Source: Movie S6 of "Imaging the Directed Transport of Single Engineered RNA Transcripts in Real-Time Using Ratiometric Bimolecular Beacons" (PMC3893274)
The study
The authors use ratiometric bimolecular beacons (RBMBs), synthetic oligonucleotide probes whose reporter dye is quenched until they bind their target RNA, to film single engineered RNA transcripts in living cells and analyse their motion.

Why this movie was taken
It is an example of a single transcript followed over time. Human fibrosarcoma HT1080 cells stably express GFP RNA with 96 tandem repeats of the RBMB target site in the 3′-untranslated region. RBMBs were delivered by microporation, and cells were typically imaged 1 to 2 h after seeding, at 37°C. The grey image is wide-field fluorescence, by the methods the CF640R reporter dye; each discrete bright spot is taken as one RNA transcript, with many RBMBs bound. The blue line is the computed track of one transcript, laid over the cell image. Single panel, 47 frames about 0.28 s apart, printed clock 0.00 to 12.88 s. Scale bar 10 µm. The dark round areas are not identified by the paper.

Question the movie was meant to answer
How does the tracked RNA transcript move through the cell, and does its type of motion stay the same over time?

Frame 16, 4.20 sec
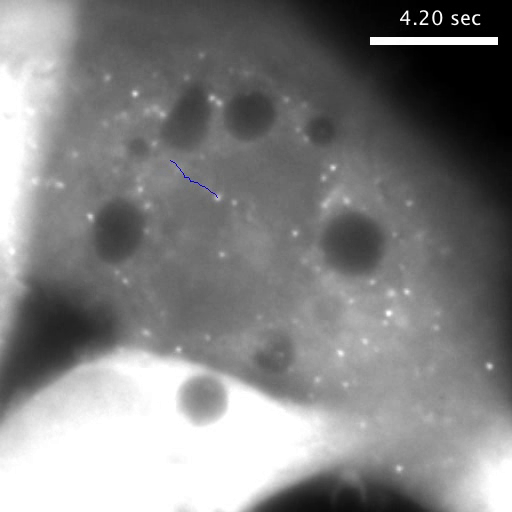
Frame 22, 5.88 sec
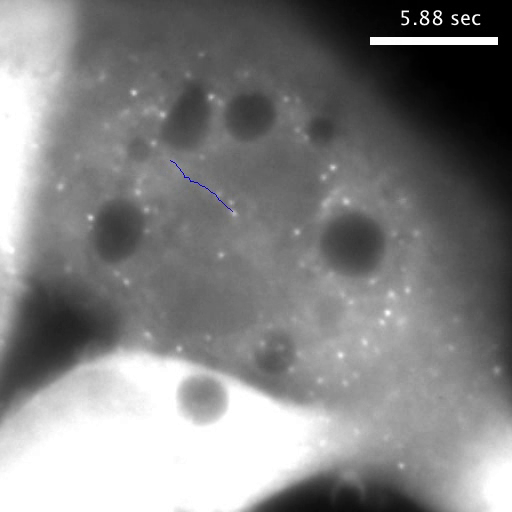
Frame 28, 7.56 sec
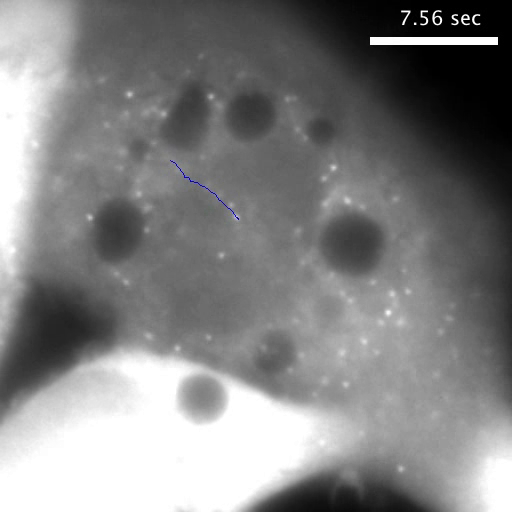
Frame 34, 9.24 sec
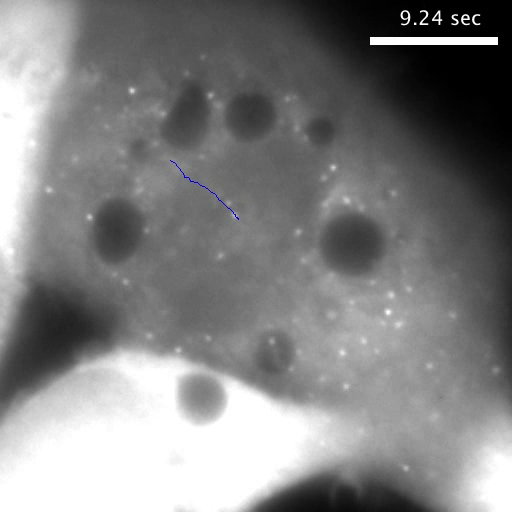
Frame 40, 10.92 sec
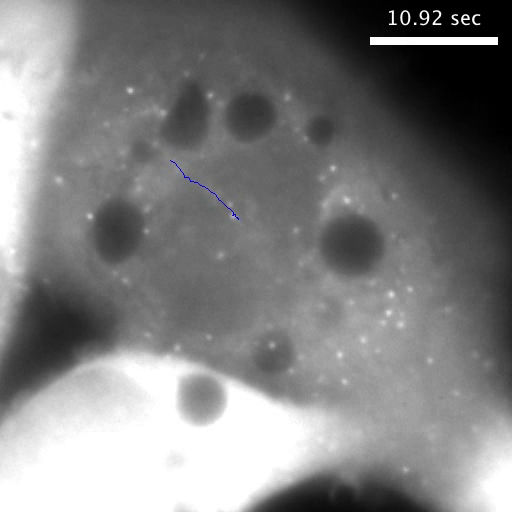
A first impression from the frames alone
The transcript backs up about half a micrometre along its own path before being held. Seen: after a run of about 7 µm, the RNA slows, slips back beneath the line it had just drawn and then stays 0.5 to 0.7 µm behind its farthest point. A freed particle would be expected to wander sideways as well as back. The near-retracing therefore hints, as inference, that the complex stayed on the same filament (opposing motor, or one-dimensional sliding on a weakly bound motor) or was pulled back by an elastic link, and was not simply released. The motion may thus have three states (run, return, hold), not two. The sideways spread is close to the drawn line width and to localization error.

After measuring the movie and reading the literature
RNA particle slips back along its own path
In one event, an RNA particle slowed at the end of a 7 µm run, slipped back about half a micrometre almost along the line it had just travelled, and then stayed nearly still; what pulled it back is not known.

The film follows one engineered RNA in a human fibrosarcoma cell, published as a transcript going from directed motion to diffusion. The question is what happens at the switch. The cause cannot be tested here: nothing but RNA is labelled, no inhibitor was used, and the return occupies about five frames.

The backward slip itself is real, in one event of one transcript. I fitted the spot with the blue overlay masked. After about 7 µm the RNA slows from 1.1 to 0.33 µm/s, reaches its farthest point in frame 26, comes back 0.45 µm by frame 31 and 0.50 µm by frame 36, and strays at most 0.05 µm from the line. The fit is unbiased under the same mask, and nearby dark bodies and a reference spot do not shift with it. An isotropic walk would rarely do this (p about 0.002 or less).

There is one measurement against this. A neighbouring spot 1.4 µm away moved 0.2 µm sideways in the same frames. Measured relative to it, the return along the axis survives (0.41 µm), but it is 32° off axis and the excess straightness loses significance (p = 0.11 and 0.14). The neighbour wanders at other times and may be independent, but local movement of filament or cytoplasm is not excluded.

So the first reader's three phases (run, return, hold) are a fair description of this track. That the RNA stayed attached or confined near its path is likely, not shown. Elastic recoil is narrowly my favoured cause, at about one third: a decaying return fits raw positions best, and speed falls with distance before the turn. But that fall would reach zero only 0.40 µm beyond the turning point, and relative to the neighbour a constant-speed return fits best. A short reversal by an opposing motor is almost as likely.

No convincing repeat was found in the five other movies opened. Of 19 automatic run-ends in four of them, two stayed on the line, both dim and at cell edges; sensitivity was limited.

The paper shows the movie and names the switch, but the text read and Figures 1 and 2 neither describe nor plot the return. The nearest known case is axonal endosomes that stall and recoil along their microtubule when tethered by light-driven nanoparticle chemistry. Reversing RNA granules are known in neurons. At most, this adds one example on a single RNA. Raw coordinates, faster frames, labelled microtubules and lower light would separate recoil, motor reversal and track movement.

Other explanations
1. Short reversal by an opposing motor on the same filament, about 0.3. For: straight retrace, 0.2-0.8 µm/s within motor range, bidirectional RNA transport known; the neighbour-relative fit prefers constant speed. Against: raw speed decays; no further run.

2. Movement of the filament or local cytoplasm, about 0.2. For: the neighbour moved sideways in the same frames, and subtracting it removes the significance of the anisotropy. Against: the neighbour did not move along the axis, moved again at other times, and near dark bodies and the reference spot stayed put. Subtraction also adds the neighbour's own motion.

3. One-dimensional sliding on a weakly bound motor, about 0.1. For: one-axis motion. Against: five consecutive backward steps, then almost none.

4. Release and free diffusion during the return, about 0.05. For: the authors' label; p = 0.11-0.14 relative to the neighbour. Against: raw p = 0.002 or below; tight hold.

5. Overlay, drift, codec or identity artefact, below 0.02.

Light-induced tethering under continuous illumination is an untested possible origin of an elastic link.

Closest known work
Nearest: PMC4674899 (opened). Axonal endosomes tethered by laser-illuminated nanoparticles stall gradually and recoil parallel to the microtubule, with perpendicular displacement at localisation accuracy. Same: slowing, recoil along the track, little sideways motion, illumination. Different: endosomes, axons, repeated jumps up to 100 µm/s, known tether; here one RNA, one slower event, no identified track. Left as new: at most one example on a single RNA.

PMC6639396 (opened): dendritic mRNA granules pause or switch direction without interruption; RNA reversal is known. Neurons; no recoil in the passages read.

PMC3640089 (opened): bidirectional RNA transport in Xenopus oocytes, measured in bulk.

PMC12937800 (opened): vesicle pauses are motor-engaged states against viscoelastic traps; similar to the hold, but vesicles.

PMC3069964 (opened): spring-like melanosome-microtubule link, measured across the track.

PMC8594469 (opened): single mRNAs carried by KIF1C; passages returned show no such return.

PMC10662051 and PMC3431353 (abstract openings only): reversals and a tug-of-war model.

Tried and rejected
A first joint fit lost the spot and was discarded. Drift, codec, mask bias and spot swapping were rejected as causes. Isotropic diffusion was rejected in raw coordinates but not relative to the neighbour spot. The exponential was challenged with five other models and three windows: it leads in raw data, barely in the shortest window, and not relative to the neighbour. A check used a wrong scale for the main movie, corrected in a check. The two other main-movie run-ends (440,19; 457,318) also went back; the first lies beside the printed clock and scale bar and the second is dim, so neither is counted. The 122-spot survey has mislinked spots (upper quartile 0.66 µm); only its median is used.

